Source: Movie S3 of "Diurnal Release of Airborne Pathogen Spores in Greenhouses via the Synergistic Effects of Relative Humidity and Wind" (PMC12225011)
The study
The authors work on Corynespora cassiicola, the fungus that causes target leaf spot of cucumber. Its spores are borne at the tips of conidiophores, mostly in chains of 2–4, and are divided by septa. The authors study how air humidity and wind affect the spores, in greenhouses, climate chambers, a wind tunnel and under the microscope.

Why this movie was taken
It is one of several close-up recordings of C. cassiicola during a fall in relative humidity. The fungus was inoculated on the side of a small block of PDA medium inside a sealed acrylic box (20 × 20 × 10 mm) and grown at 25 °C for 48 h. The seal was then opened and calcium chloride, a desiccant, was added to dry the air while the spores were watched under a light microscope. Single view, no fluorescent marker. Red arrows in late frames were added by the authors. No clock, humidity reading or scale bar is visible in the frames supplied; the frame interval is not given.

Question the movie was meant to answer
What, if anything, happens to the spores and hyphae, outside and inside, as the air around them dries?

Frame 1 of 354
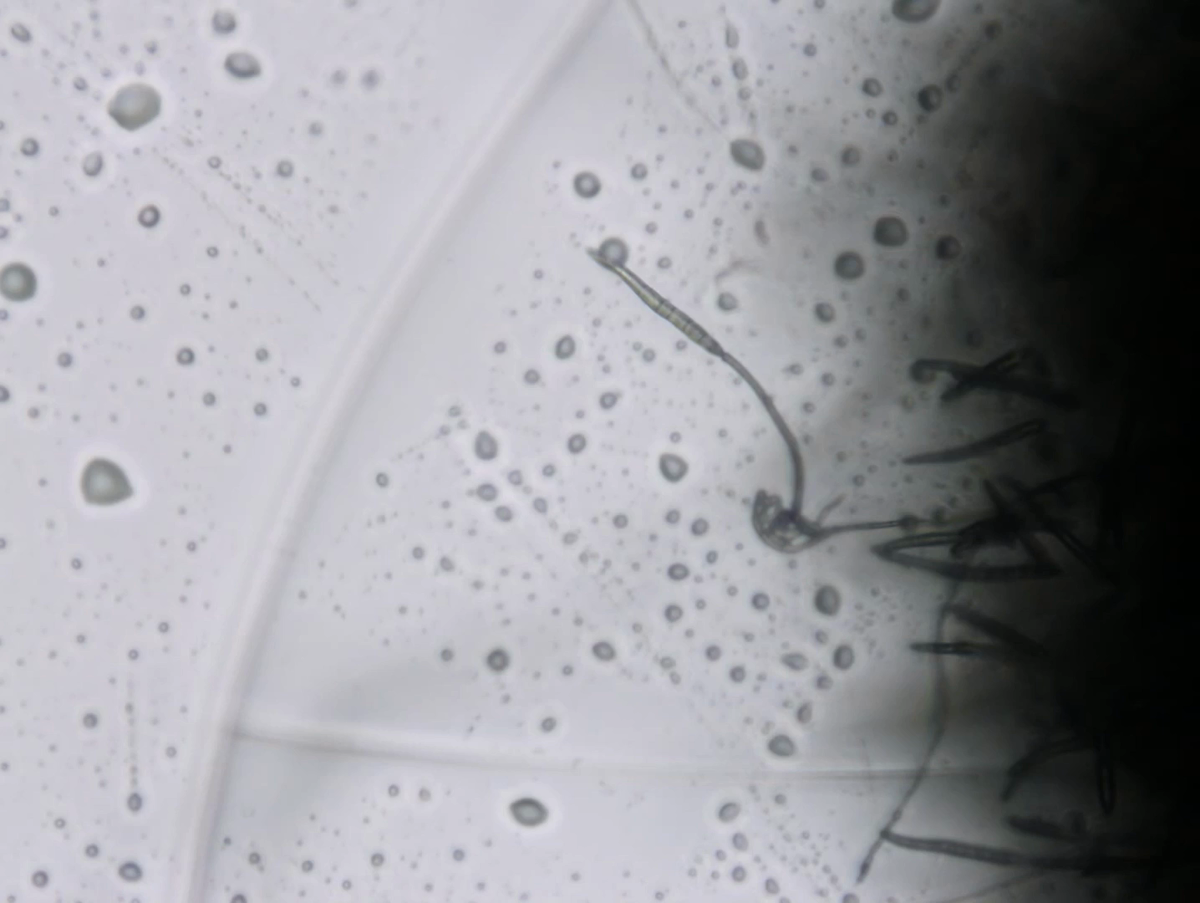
The fungus carries its spore out into the air of the box: a slender, curved stalk, probably the conidiophore, rises from a twisted hyphal knot beside the agar and ends in a tapered conidium. Several cross-walls divide the conidium into short compartments. More hyphae or spores project from the dark edge of the block. Hyphae normally draw water and sugars from the medium and supply the aerial stalk, while turgor presses the cell contents against the stiff wall. The spore is cut off from its stalk by a septum, and this narrow junction is where it must eventually break free to become airborne.

The fungus appears hydrated now. The conidium and stalk have smooth, unbuckled outlines, and no obvious gas bubbles show inside the spore compartments, although the stalk is too dark to judge fully. The many droplets, probably condensation on the box wall, suggest nearly saturated air, so the exposed cells should be losing little water.

Drying will test how the walls and contents cope when water leaves faster than it is replaced. The cells could shrink, twist or collapse. In some other dry-air spore-shedding fungi, stiff walls put the cell water under tension until a gas bubble forms and the wall recoils. Nothing here yet shows which response this fungus will use.

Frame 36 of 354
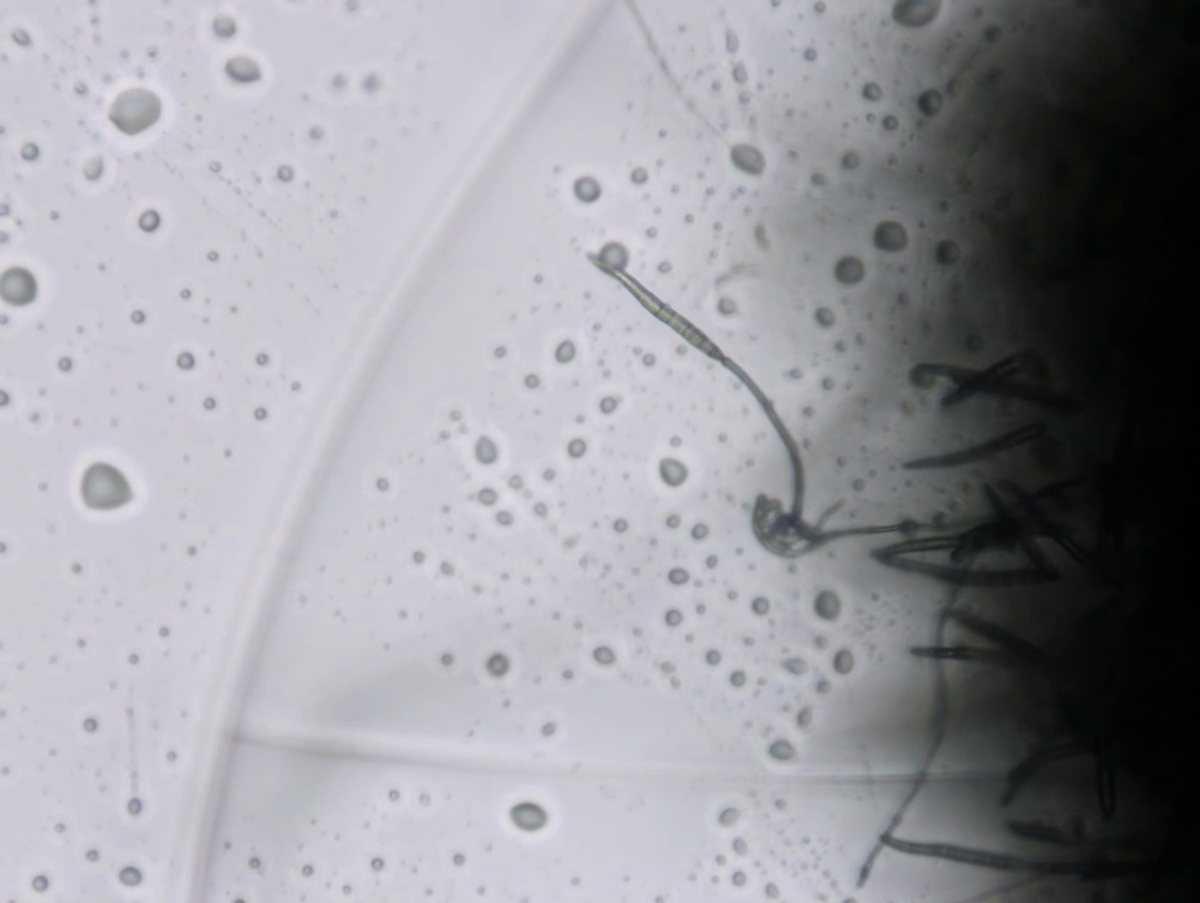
The air has begun to dry, but the fungus does not yet respond visibly. Many of the finest condensation droplets between the stalk and the box wall shrink or vanish, while larger ones persist, as expected when evaporation starts, because small drops have the most surface for their volume. This supports the earlier reading that they are water, though the remaining drops probably keep the air near the fungus moist.

The conidium stays attached to its stalk, with the same curve and septate outline and no clear gas bubble; its slight displacement matches a drift of the whole view. The exposed cells may be losing little water, or the hyphae may be replacing it from the agar. Alternatively, turgor may already be falling unseen: a stiff wall can let pressure drop a great deal with very little change in cell volume, so an unchanged shape does not prove the cells are still fully turgid.

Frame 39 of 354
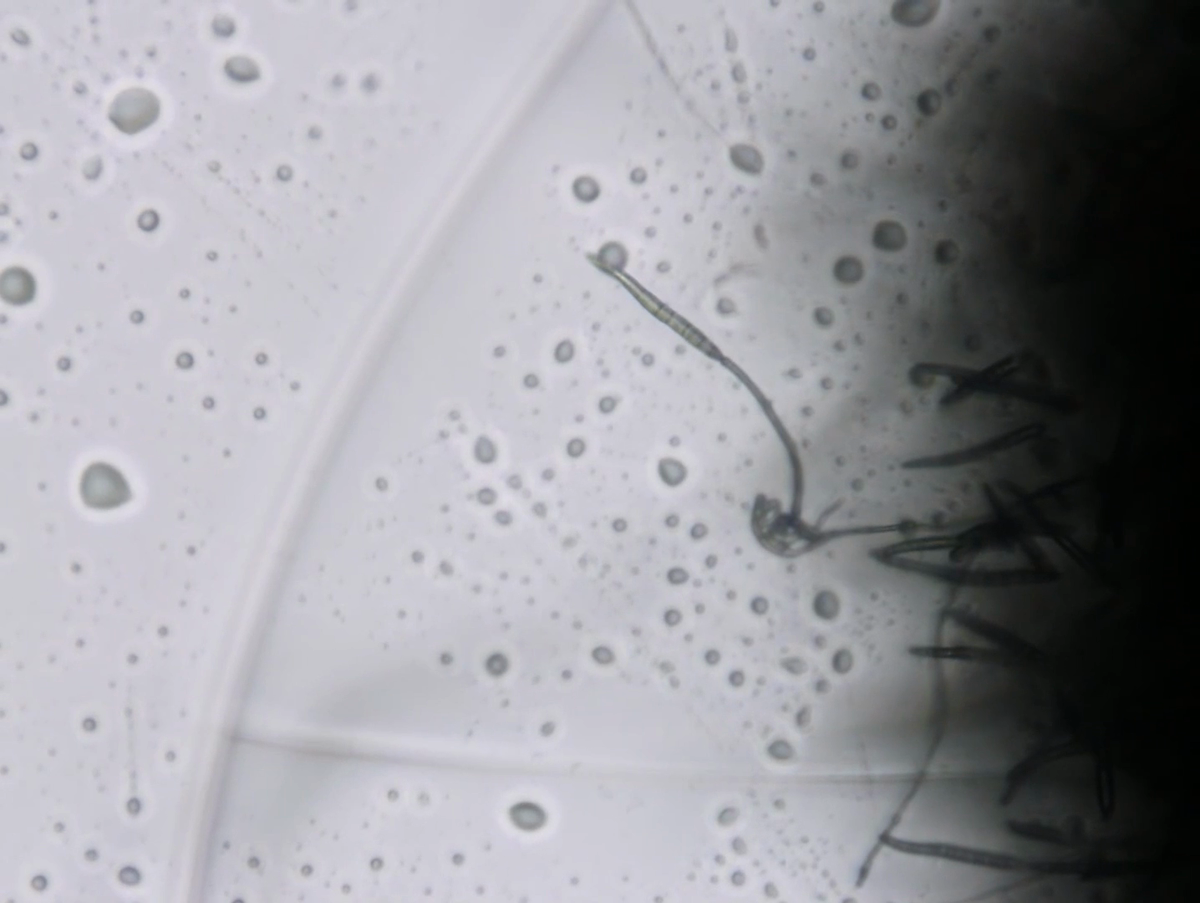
The fungus holds steady over these few frames. The conidium keeps its septate outline, stays joined to its stalk and shows no clear gas bubble in any compartment. The stalk's bend and the hyphal knot at its base are also unchanged, and the tiny shift is shared by the droplets and the agar edge, so the whole view moved rather than the cells.

The larger condensation droplets persist almost unchanged, including one that overlaps the spore tip, although whether it touches the spore or lies on the wall behind it cannot be told. Their survival suggests that the air close to the fungus is still fairly moist. Water loss from the spore and stalk is therefore probably still slow or matched by supply through the hyphae; any fall in turgor has not yet been enough to deform the walls visibly.

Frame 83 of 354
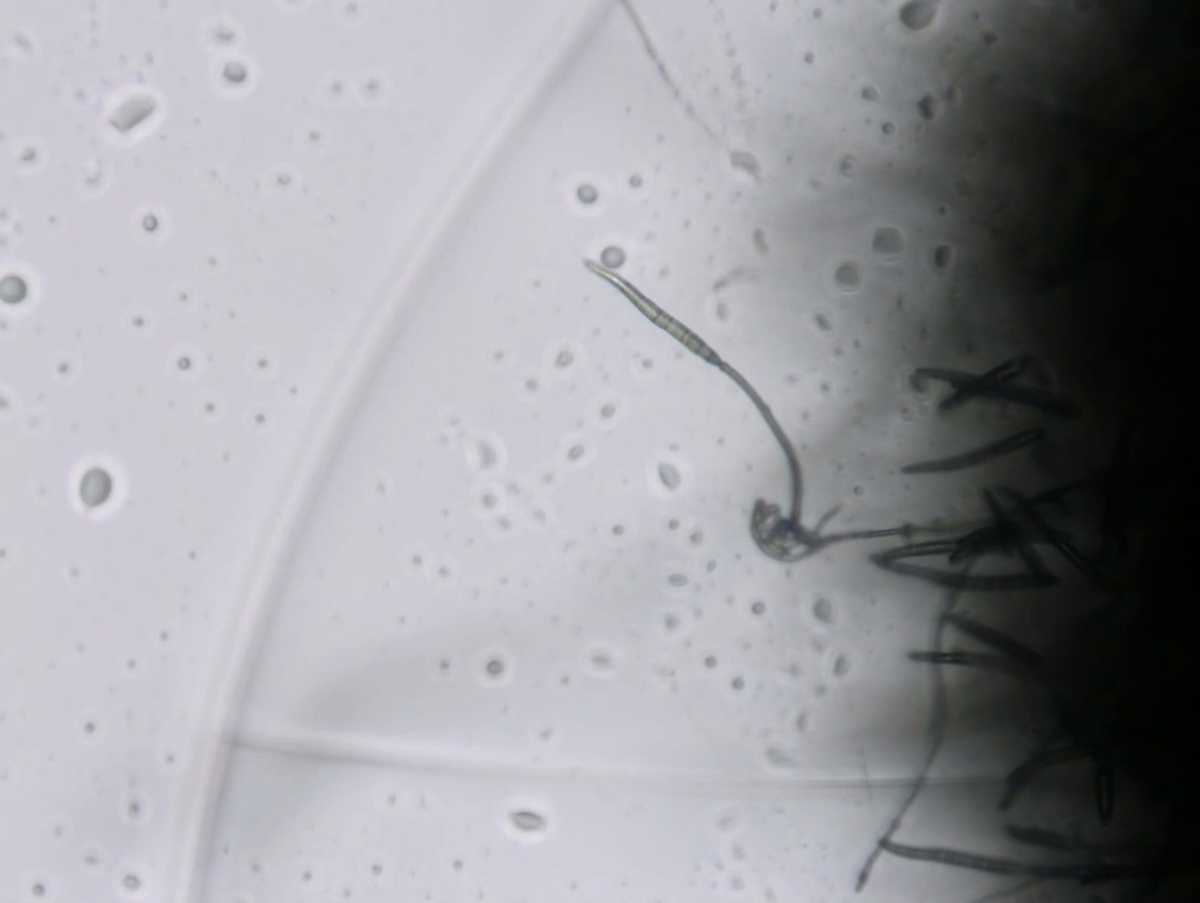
The air around the fungus is now drying substantially, yet the exposed spore and stalk still hold their form. Across the box wall the condensation droplets shrink, flatten to faint irregular remnants or disappear, and the loss continues steadily through the interval. The evaporation has therefore passed beyond the finest drops, and the moist layer that probably sheltered the fungus earlier is being depleted.

The droplet beside the conidium's tip has drawn back enough to expose the tip, which shows no obvious collapse. The compartments and cross-walls remain visible, no distinct gas bubble appears, and the stalk keeps its bend once the slight drift of the view is allowed for. The cells are probably losing water faster than before, with turgor falling while stiff walls, and perhaps water supplied from the agar, limit the change in shape. The persistence of the spore's form while free water recedes fits that delay, but cannot show whether its walls are already under tension.

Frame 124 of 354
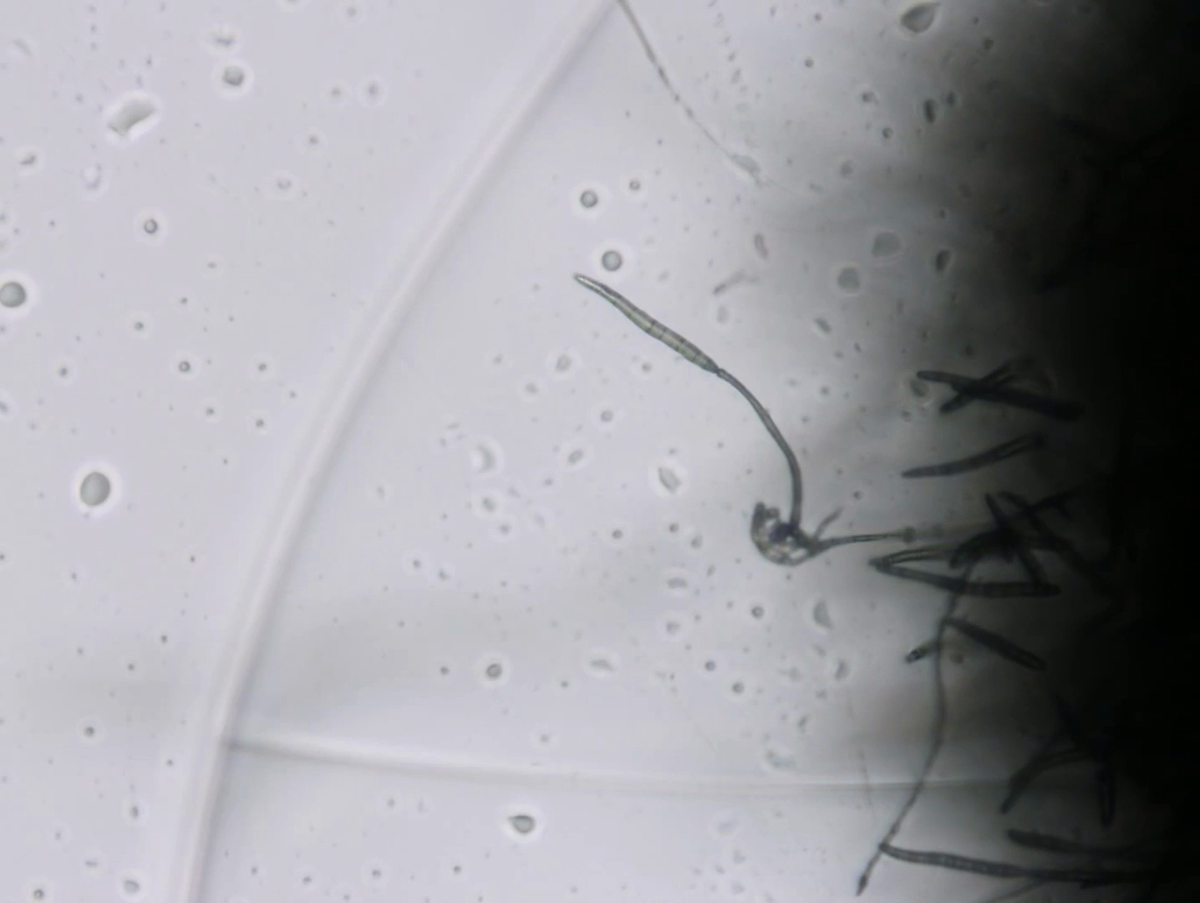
The fungus has begun to move and deform as it dries. From about frame 92 the stalk bends and the conidium swings about five degrees in one direction, most quickly around frames 93 to 101 and again after 115, so the movement comes in bouts. The tip straightens and leads the first bout as it moves away from the neighbouring droplet, so release from a film of water may have contributed there. The basal knot stays almost fixed. The stalk also narrows, by roughly a tenth, and by the end a pale, flattened-looking stretch shows along its middle.

From about frame 114 a dark-lined dent forms along one side of the conidium near its tip. This is probably the thinner distal wall being drawn inward as the contents lose volume. The broader body keeps its septate outline and shows no gas bubble.

At the agar edge a neighbouring spore swings sharply to a new angle within three frames, 119 to 121, while the spore in the open keeps bending smoothly. Falling turgor and uneven shrinkage of the stalk wall probably drive the slow bend; stored strain or a broken water film could explain the neighbour's jump, which nothing here distinguishes.

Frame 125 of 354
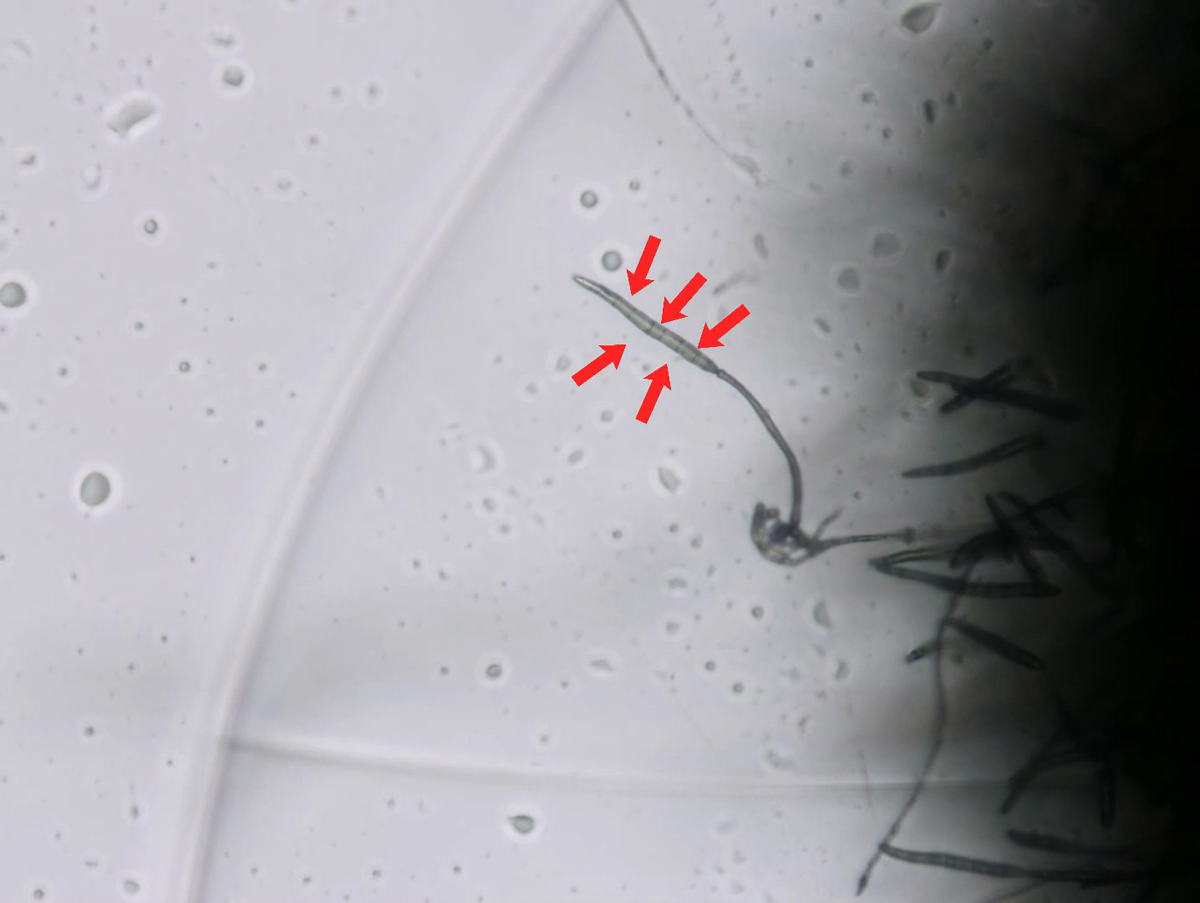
The stalk is still bending: even over this single frame the spore turns by about a quarter of a degree, roughly eight times the scatter while it was still, which is among the fastest steps of the movie so far. No wall suddenly buckles or recoils, and the conidium keeps its curve, its cross-walls, its attachment and the dent near its tip.

What is new is the authors' arrows, which point at both flanks of the conidium, along its middle and basal compartments. They direct attention to the spore body rather than to its junction with the stalk or to the dented tip, but do not show what happens there. These compartments are divided by septa and exposed to drying air, so water lost through their side walls is probably replaced only slowly from the stalk. Their walls may be about to draw inward, as the tip's has begun to do, or the shrinking contents may be pulled into tension until gas appears. In the marked compartments neither a clear sideways collapse nor a distinct bubble can be made out, so both remain possible.

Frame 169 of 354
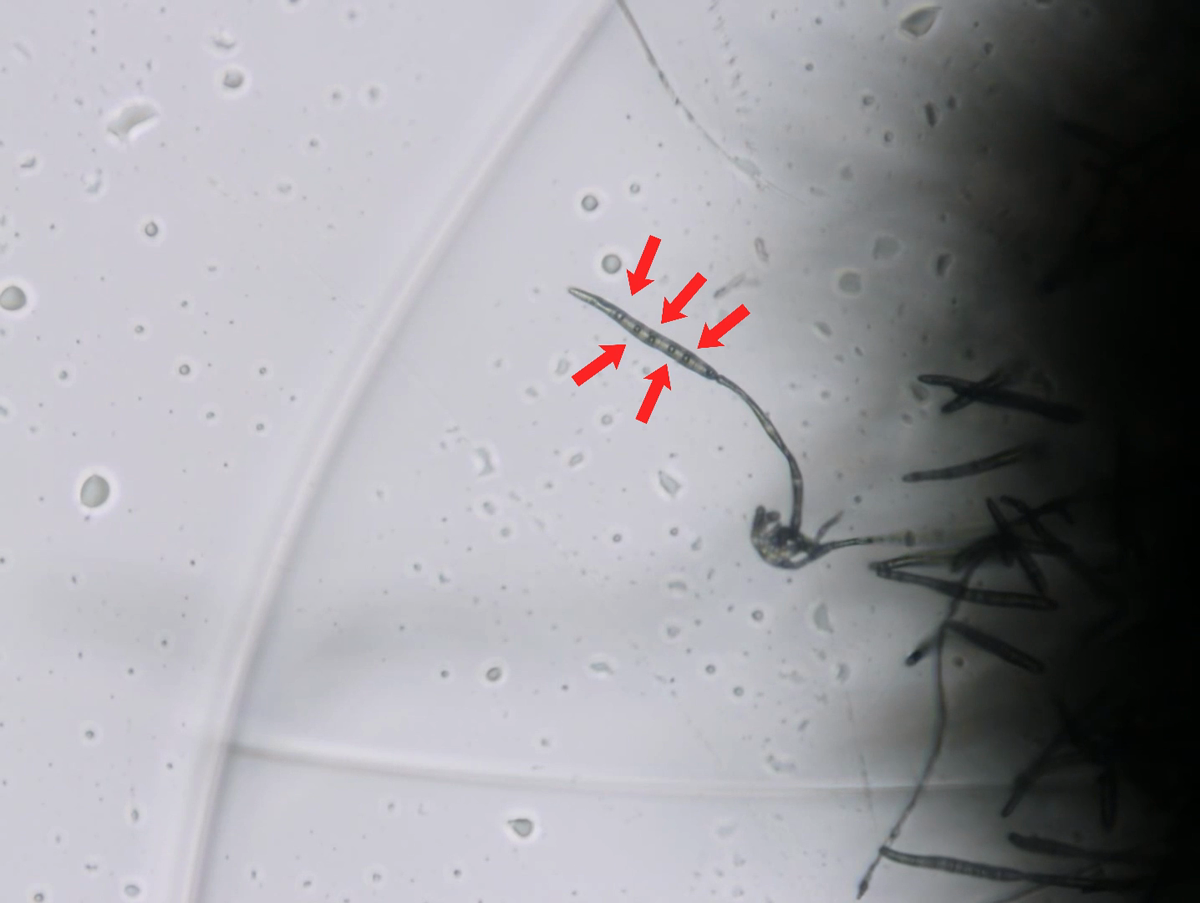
Gas bubbles appear inside the spore, one compartment at a time. Each arises abruptly, within one or two frames, as a dark-rimmed spot between two cross-walls and then stays. The first forms at frame 128 in a compartment close behind the dented tip, the next at 132 in the cell nearest the stalk, then at 135 and 137-138 in the middle, 147 toward the base and 160 in the long compartment still without one. There is thus no simple wave along the spore.

Sudden, separate failures in walled-off cells are what rupture of water under tension predicts: water leaves through the side walls, the stiff wall resists following, and each compartment gives way on its own. In fern sporangia drying cells are known to rupture and show gas bubbles in this way [PMC4596474]. Slowly condensing cytoplasm would hardly switch so abruptly, although the tension itself is not measured. The dented tip beyond the first bubble stays free of them.

The stalk becomes patchy and more angular, which suggests flattening or twisting. The spore swings almost three degrees further, pausing and slipping back about 0.2 degree between frames 132 and 137. The body's width does not visibly rebound, and the spore stays attached.

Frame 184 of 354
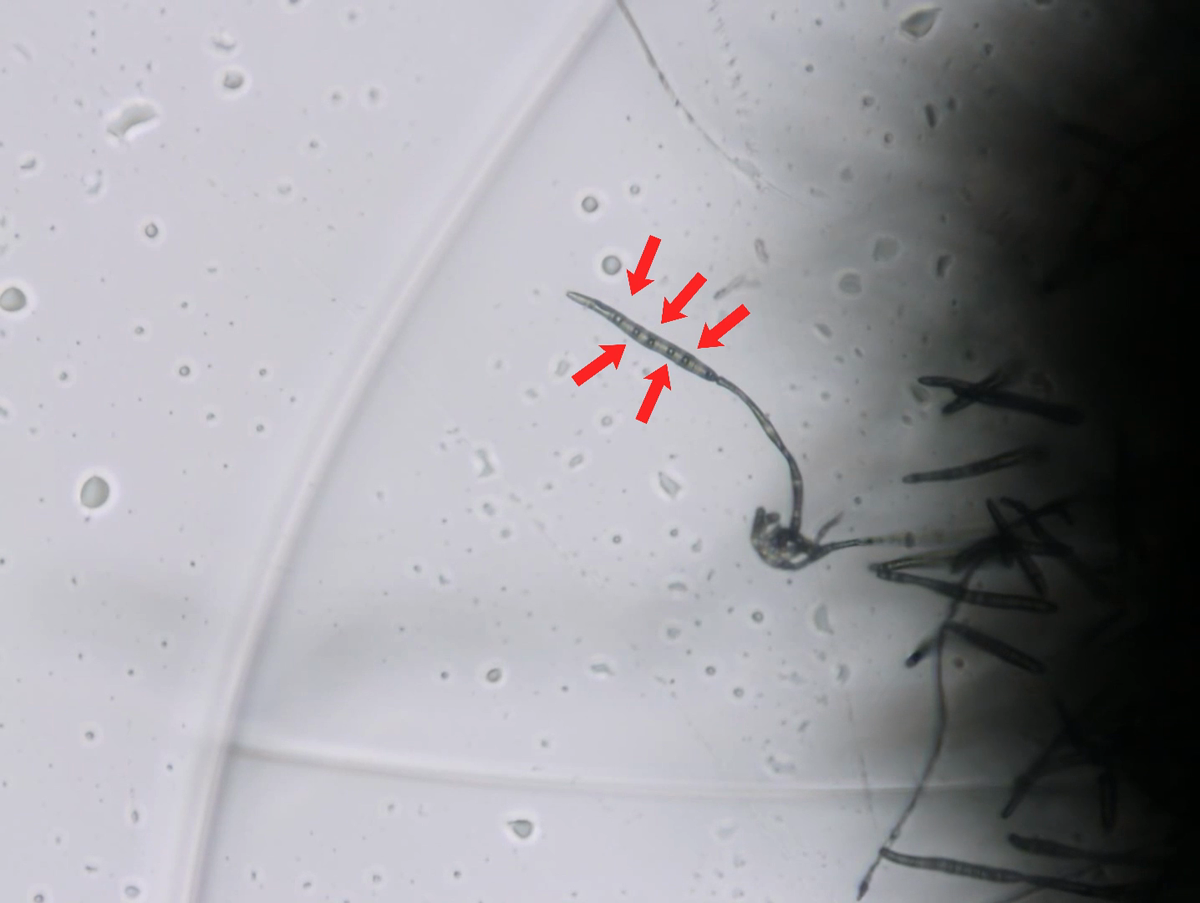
The spore continues to dry with no new rupture: the same six bubbles remain, each in its own compartment. Several widen slightly, most clearly the latest one, as expected if water keeps leaving through the walls and gas takes its place. The pale tip, which has no bubble, becomes slightly darker instead, which fits further loss of volume there. A gas-filled spot that only grows after a sudden start fits better than condensed cytoplasm around vacuoles or lipid, although the contents are not identified directly.

The stalk stays thin and unevenly filled, with pale stretches along its length, which fits flattening or emptying. It is still bending: the spore turns almost one degree further in the same direction, at nearly the same pace as after the bubbles began, so the stalk shows no sign of having stiffened. Bubble formation has therefore neither stopped the bending nor released the spore.

